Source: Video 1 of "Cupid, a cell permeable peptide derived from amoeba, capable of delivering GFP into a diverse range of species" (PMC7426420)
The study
The authors fuse Cupid, a 16-amino-acid sequence from the Dictyostelium discoideum genome, to GFP and add the protein to amoebae, mouse cardiomyocytes, plant cells and a fungus, to test whether it enters them. The protein is added denatured and non-fluorescent; it can fluoresce only once GFP has folded.

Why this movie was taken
It belongs to the fungal test. A living mycelial network of wild-type Phycomyces blakesleeanus NRRL 1555(–), inside a small agar block, was soaked with 5 µM Cupid-GFP, and imaged on a confocal microscope about 90 min later. This file is the phase contrast view, in greyscale with no fluorescent marker shown; Video 2 is the green fluorescence and Video 3 the overlay. Single panel, with position axes in µm; scale bar 50 µm. The imaging interval is given as 8 s, but the total length is given as both 4 min and 1 min 42 s, and neither fits the file's 200 frames, so the real time per frame is unsure. No clock is printed.

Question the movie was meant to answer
What do the hyphae and their contents look like over time in the treated, living mycelium?

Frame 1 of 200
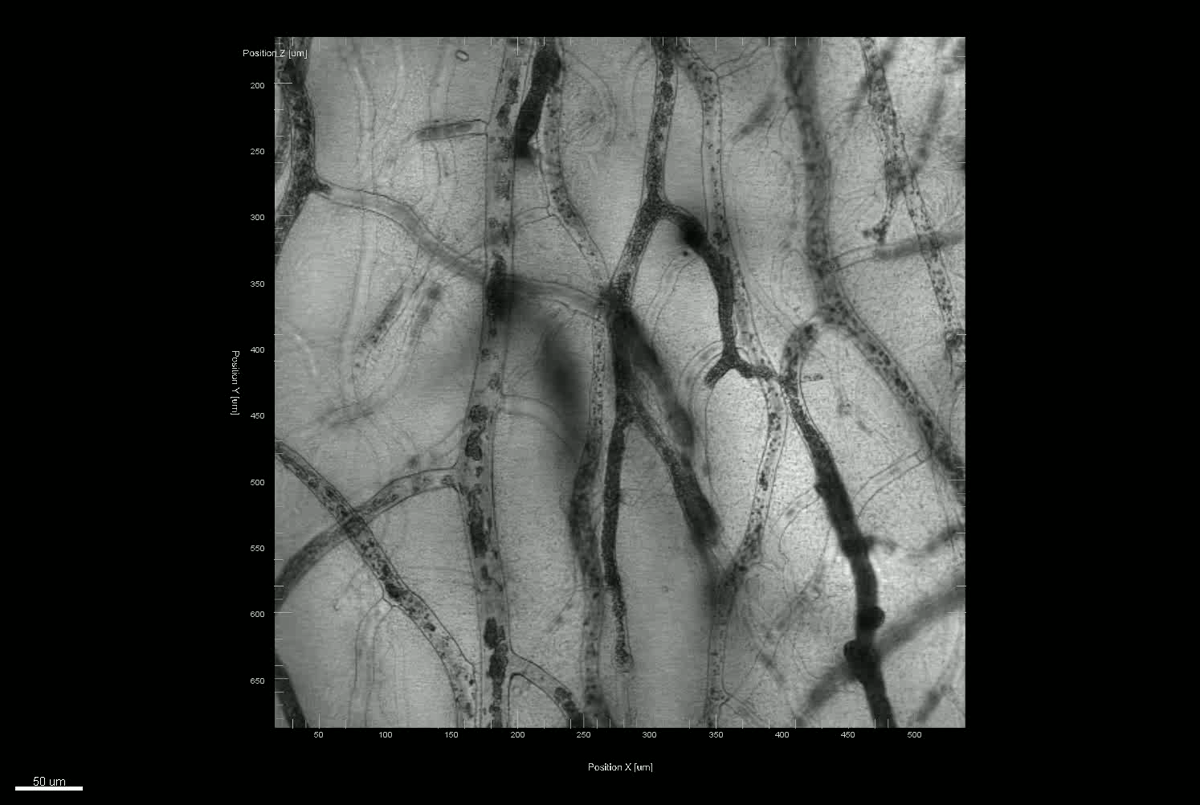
The mycelium of *Phycomyces* is a branching network of walled tubes, each normally a coenocyte: many nuclei share one cytoplasm with few cross-walls. In such fungi, turgor, bulk flow and motors on the cytoskeleton carry nuclei, mitochondria, vacuoles and lipid droplets toward growing tips, and older stretches are emptied and sometimes sealed off by septa. The experiment asks whether Cupid can carry denatured GFP across wall and plasma membrane into this shared cytoplasm, where GFP would have to refold to fluoresce. This unlabelled view cannot show entry; it shows the condition of the hyphae that would receive the protein, about 90 min after soaking.

The network is already very uneven in content. Some hyphae and their branches are packed with dense granular cytoplasm, others hold scattered granules and irregular clumps in a clearer lumen, and several pale tubes look nearly empty. In one central hypha the dense cytoplasm thins to a granular end while the tube outline seems to continue beyond it, perhaps a retracting or advancing cytoplasmic front. The clumps in the wide hypha could be cytoplasm gathered between large vacuoles, or degenerating contents. The walls look intact, but only movement of the contents can show which hyphae are still active; blurred tubes simply lie at other depths in the agar.

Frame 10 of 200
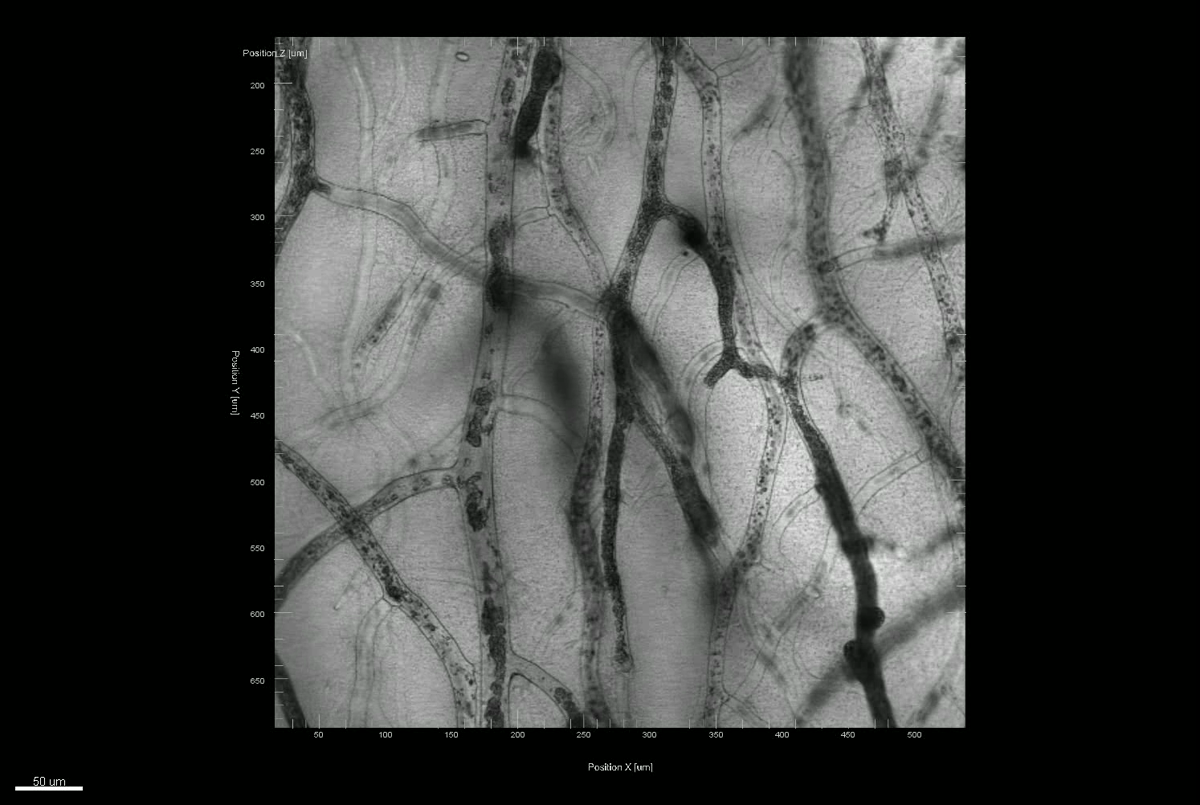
The wide hypha moves its contents both ways at once. Its irregular clumps shift together along the tube, past the side-branch junction toward the point where a paler hypha crosses, by roughly 10–20 µm, largely keeping their order while the walls stay put. Meanwhile small granules and faint strands in the same lumen travel the opposite way, mainly along the wall opposite the side branch, covering about 30 µm. One pressure-driven flow would carry everything in one direction, so at least the counter-moving granules need another drive, probably motors on cytoskeletal tracks in the layer of cytoplasm lining the wall. In another fungus, *Ustilago*, microtubule-based transport moves endosomes in both directions (PMC4895713). The large clumps could be pushed by a turgor difference or dragged by a moving cytoskeletal network. Opposed traffic fits living cytoplasm better than passive leakage alone. With the real interval unsure, no speed per second can be given.

Transport is uneven across the network: the granular end in the central hypha holds its position and the dense hyphae beside it barely change. A granule-filled hypha on the far side of the network creeps along by only about 3–4 µm. The still ones may be plugged, sealed by septa, or too dense to show internal flow.

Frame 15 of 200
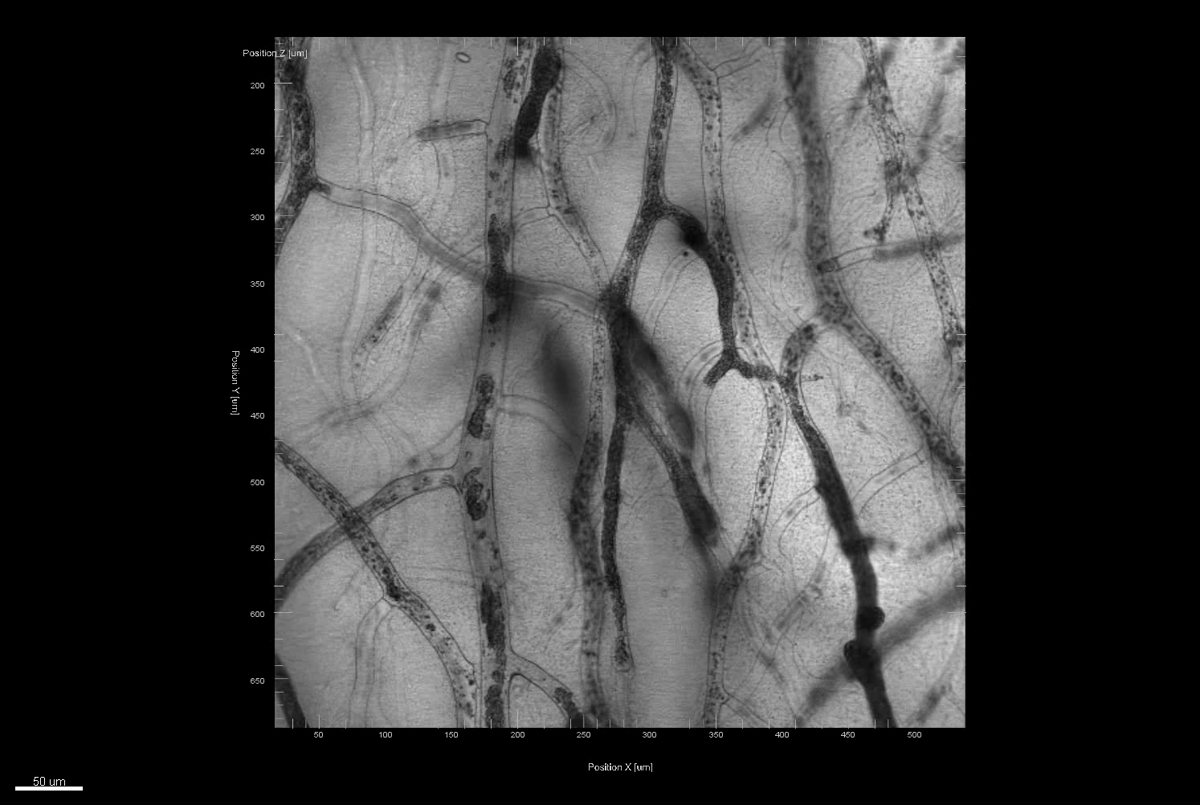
The wide hypha keeps carrying its large clumps the same way, so this is sustained transport rather than a brief jolt. They advance by another 7–10 µm or so while the side-branch junction and walls stay in place. Material on both sides of the crossing hypha shifts in the same direction, which suggests one open lumen with no complete septum across this stretch. The clumps change outline slightly but keep their order and approximate spacing. That fits a common flow or a moving cytoskeletal network carrying them better than independent motor-driven movement of each clump. Small granules still slip back past them, so a pressure difference can explain the clumps at most, not all the traffic; its source, if it exists, lies out of view.

The granular end in the central hypha still holds its position, and the dense hyphae beside it show no clear net movement. Fast transport is therefore local to certain hyphae, so any protein that entered would probably be spread unevenly through the mycelium.

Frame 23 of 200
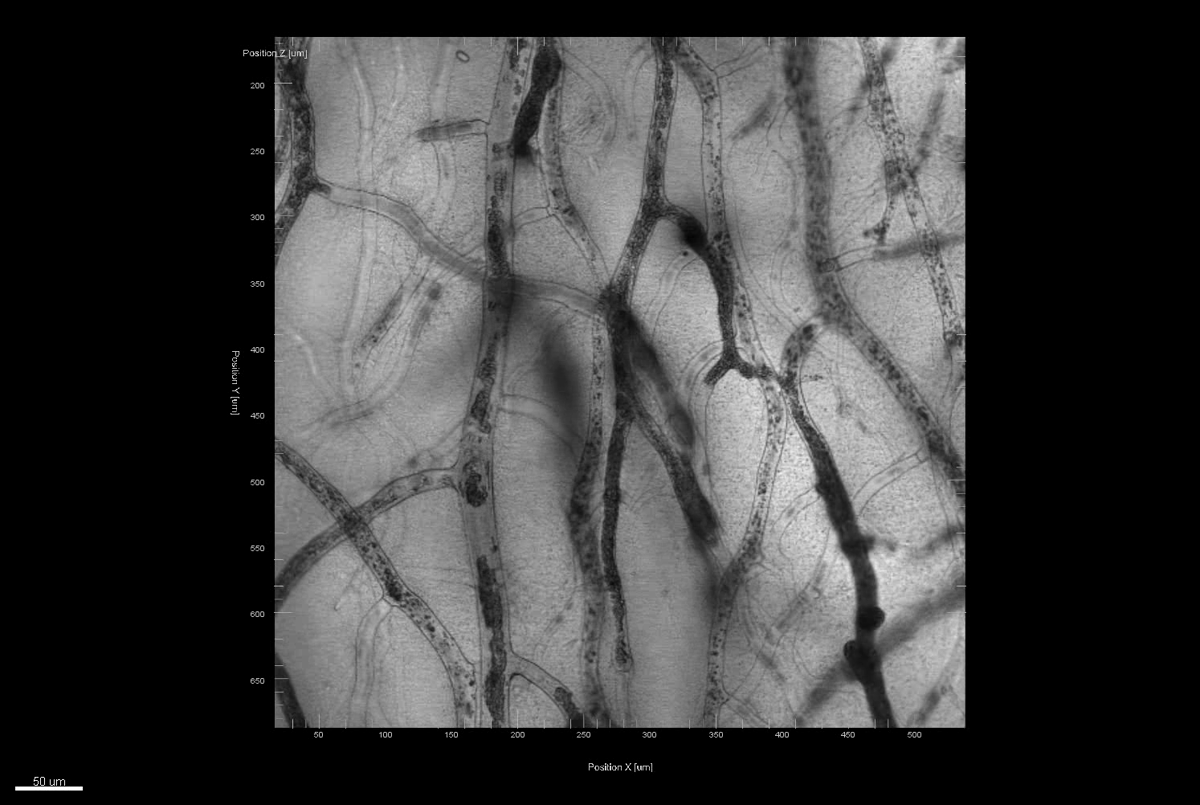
The wide hypha keeps moving its contents toward and past the crossing hypha, but the load no longer travels as one train. The long clump behind the side-branch junction advances roughly 15–20 µm, while the clump at the junction moves only about half that or less, so the gap between them shrinks. The clump ahead of the junction draws out into separate lobes, and the formerly clearer stretch beyond the crossing now holds denser granular material.

The spacing I called roughly preserved is therefore changing, which argues against rigid transport on one moving cytoskeletal network. Flow that carries soft, deformable material would behave this way. The junction clump may lag because it sits in slower fluid near the wall, or because some flow enters the side branch; local attachment is another possibility. Neither is resolved here.

The granular end in the central hypha stays put, and the densest hyphae still show no clear net transport, so the flow remains selective.

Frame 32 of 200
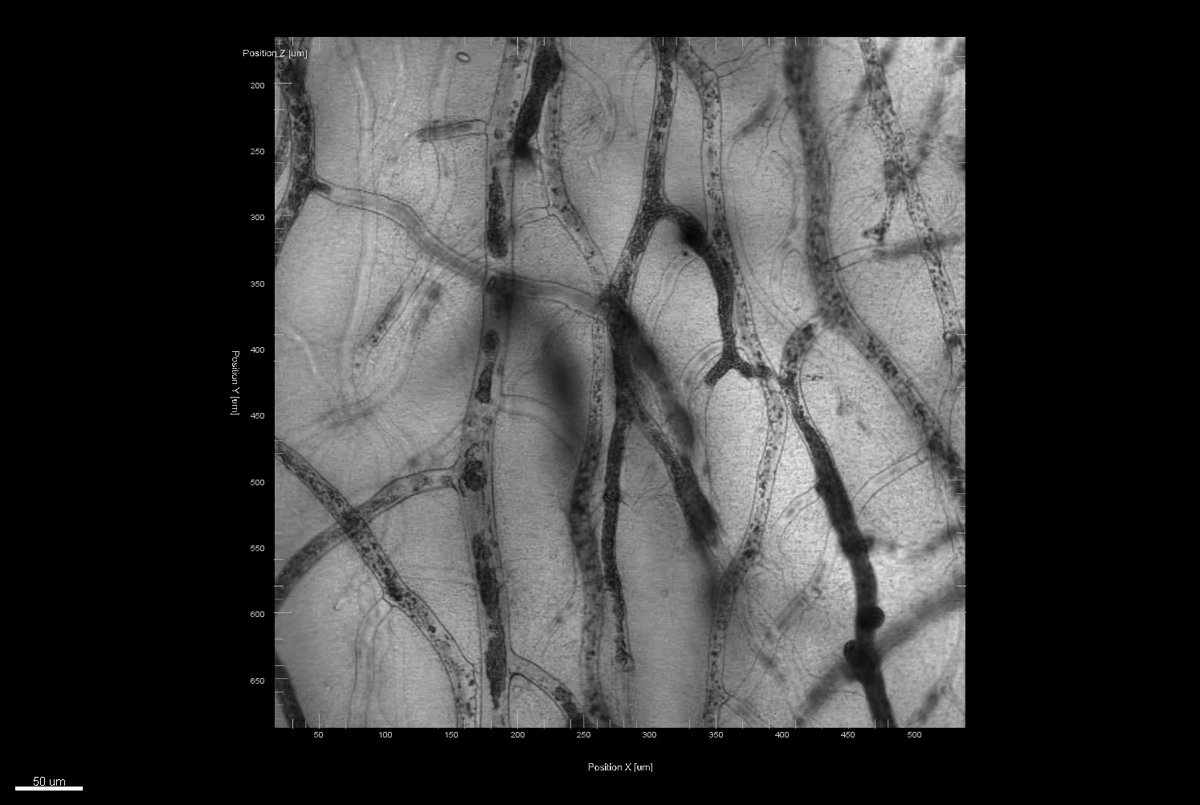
The wide hypha keeps streaming toward and past the crossing hypha, and its load is separating further into discrete plugs with clearer fluid between them. The long trailing clump and the clump ahead of the side-branch junction each advance by roughly 20 µm, but the junction clump moves only about 8–10 µm. The gap behind it narrows while the gap ahead widens, so this clump is being held back selectively at the branch mouth. Slow fluid in that recess, or partial attachment to the wall, would explain this; I see no clear transfer into the side branch.

Beyond the crossing, the denser material now ends in a distinct rear edge with clear lumen behind. The trailing column also shows its tail, so the supply arrives in packets, probably dense cytoplasm separated by vacuole-filled or watery stretches. Which of these fills the gaps cannot be told without a membrane marker.

The granular end of the central hypha and the densely packed hyphae still show no net advance.

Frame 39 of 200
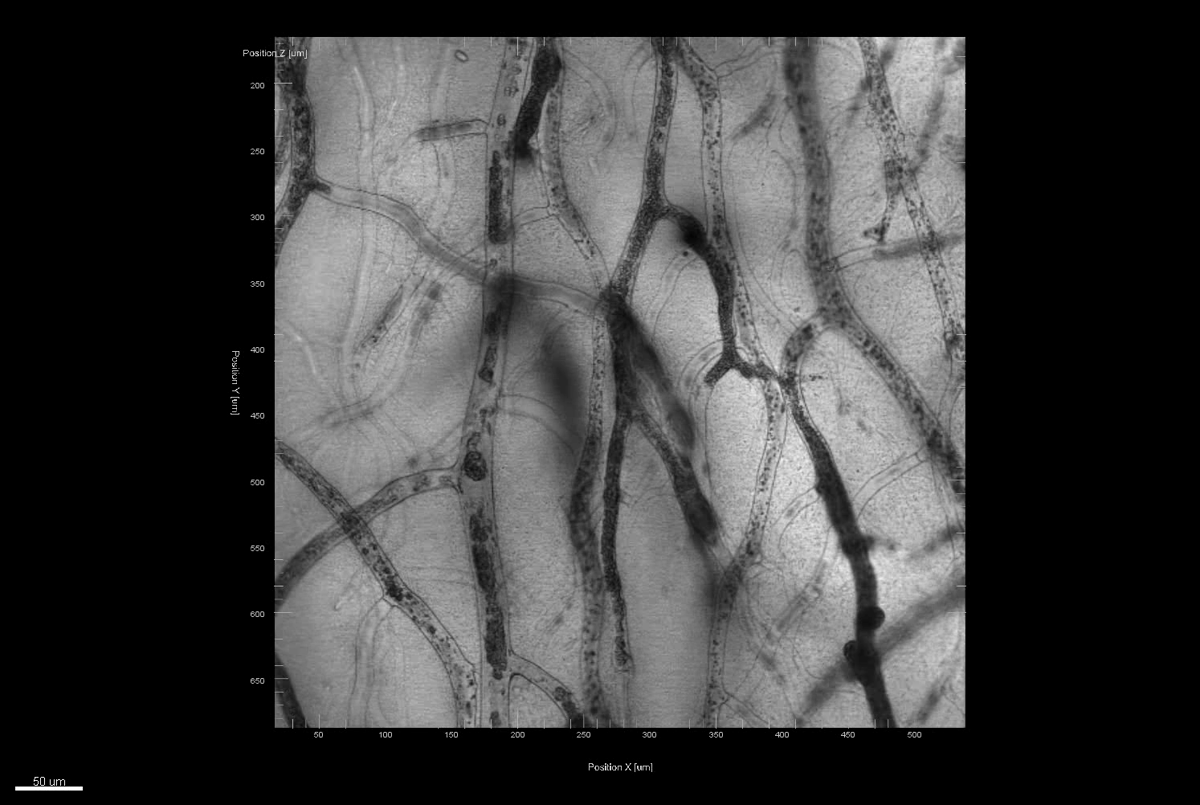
The wide hypha keeps drawing its large masses toward and past the crossing hypha, and the supply behind the junction is running out into clear lumen. The long trailing column advances by roughly 15–20 µm, bringing its tail up to the mouth of the lower side branch with little dense material following. The clear stretch behind need not be moving with it: the small granules that can be followed along the wall still travel the other way, so the masses and the layer lining the wall move independently.

The column closes on the clump at the upper junction, which moves only about 7 µm, with a smaller lobe just ahead of it. That clump creeps rather than stops, so drag or a yielding attachment fits better than firm anchorage. The plug beyond the crossing advances by about 12 µm. These unequal steps suggest that resistance differs between the plugs, with softer or more watery material yielding between them.

The central hypha's granular end and the densest hyphae still show no net transport.

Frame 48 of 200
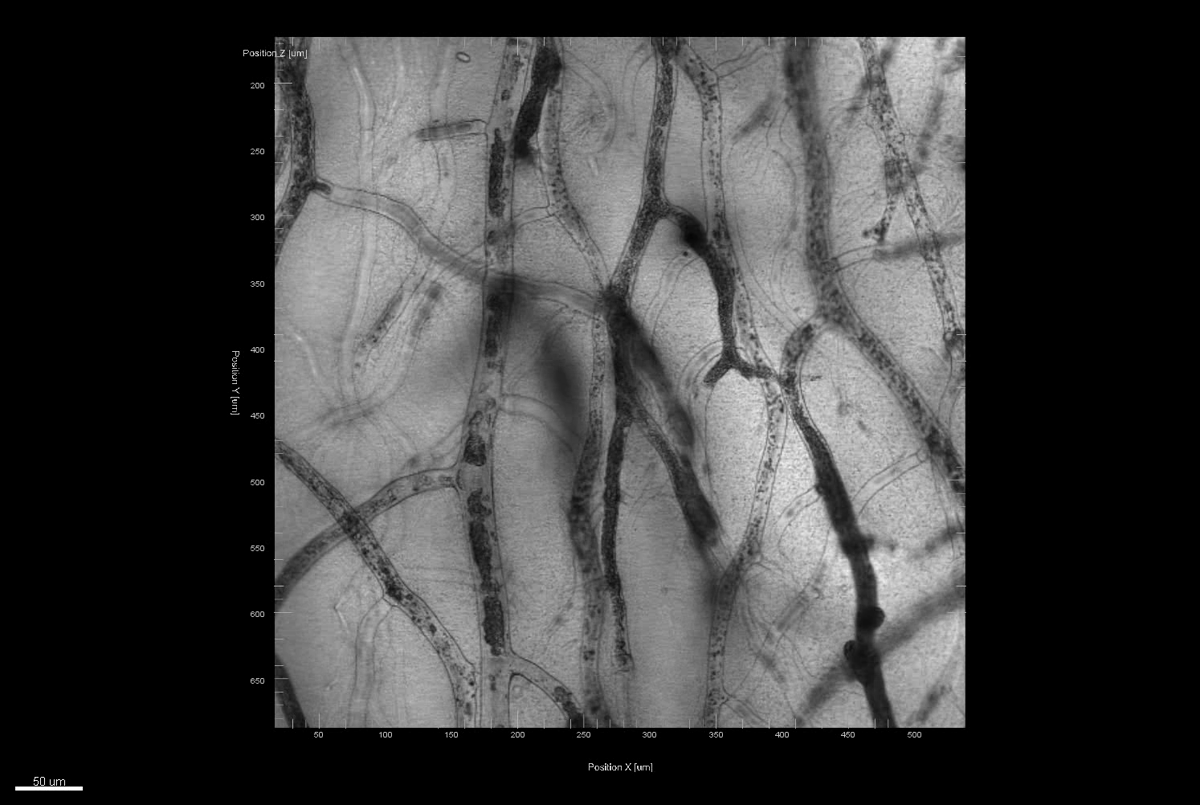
The wide hypha keeps carrying its plugs toward and past the crossing hypha, and the clump held at the upper branch mouth is now working free. That clump advances roughly 10–12 µm, slightly faster per frame than before, and passes just beyond the mouth, while the small lobe ahead of it draws away. This weakens the idea of firm attachment and favours temporary drag beside the branch opening, though a weak tether that yielded would look the same.

The trailing column moves as one piece as it nears the junction: its tail and front each advance about 16–19 µm, so it keeps its length. It gains on the slower clump ahead, and the clear gap between them narrows, but nothing yet compresses it. The plug beyond the crossing travels a similar 20 µm, so transport persists even where clear lumen separates the plugs.

The central hypha's granular end and its dense neighbours remain in place.

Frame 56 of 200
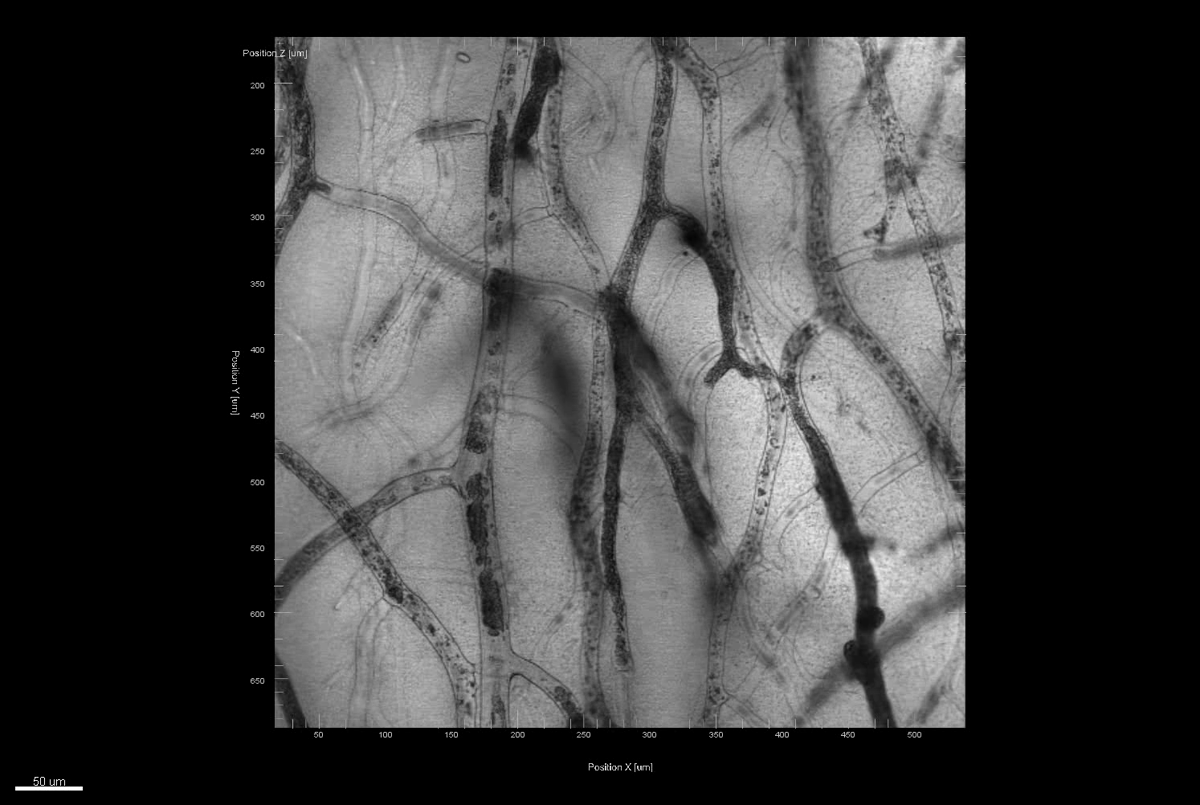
The wide hypha is still streaming, and its supply is being renewed: dark granular material has entered the lower stretch, behind the clear gap that followed the trailing column. This corrects my suggestion that the supply was running out and supports delivery in packets, with dense cytoplasm alternating with watery or vacuolar stretches.

The trailing column moves as a unit this time, its front and tail both advancing roughly 12–15 µm, and the plug beyond the crossing covers a similar distance. Such matched steps fit one flow through a shared lumen. The clump past the upper branch mouth advances only about 8–10 µm, so leaving the opening has not fully freed it. Drag along the wall is therefore more likely than the branch recess alone, though a weak tether remains possible.

The sparse hypha beyond the dense branches also rearranges its granules, but I cannot assign a net direction. The central hypha's granular end stays in place.

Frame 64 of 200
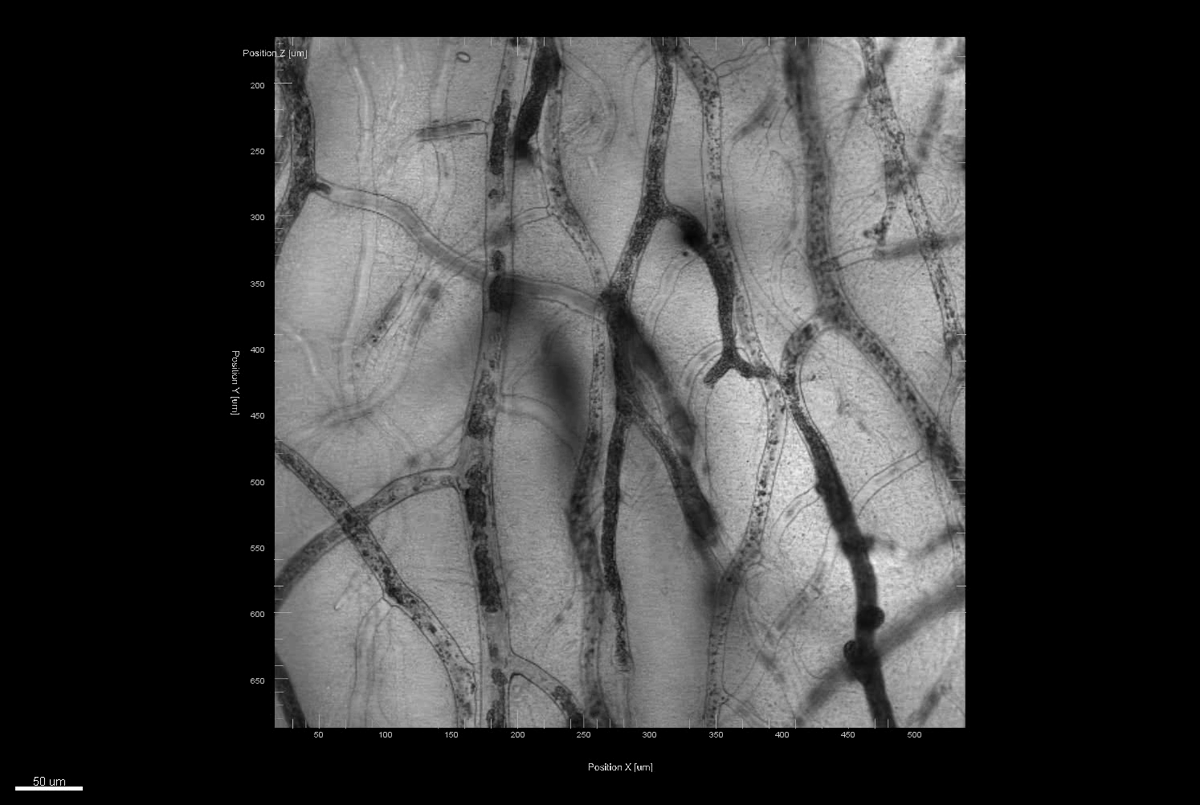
The wide hypha's large masses still move on, but the trailing column is now bunching up as its front reaches the upper branch mouth. The tail advances roughly 15 µm while the front manages only about 5–8 µm, turning rounded at the opening, so the column shortens by nearly 10 µm. An earlier clump also slowed here, so the junction itself seems to matter more than my last note allowed. The lumen widens there, which would slow local flow, and some fluid may enter the branch, though I see no dense material doing so.

The clump just ahead advances about 10 µm, a little faster than the column's front, so the clear gap between them widens. Direct blockage by contact is therefore unlikely. The plug beyond the crossing travels about 15 µm, so movement continues past the slow stretch.

Behind the tail, a small clump lies ahead of the next granular packet, showing that delivery continues unevenly. The central hypha's granular end remains in place.

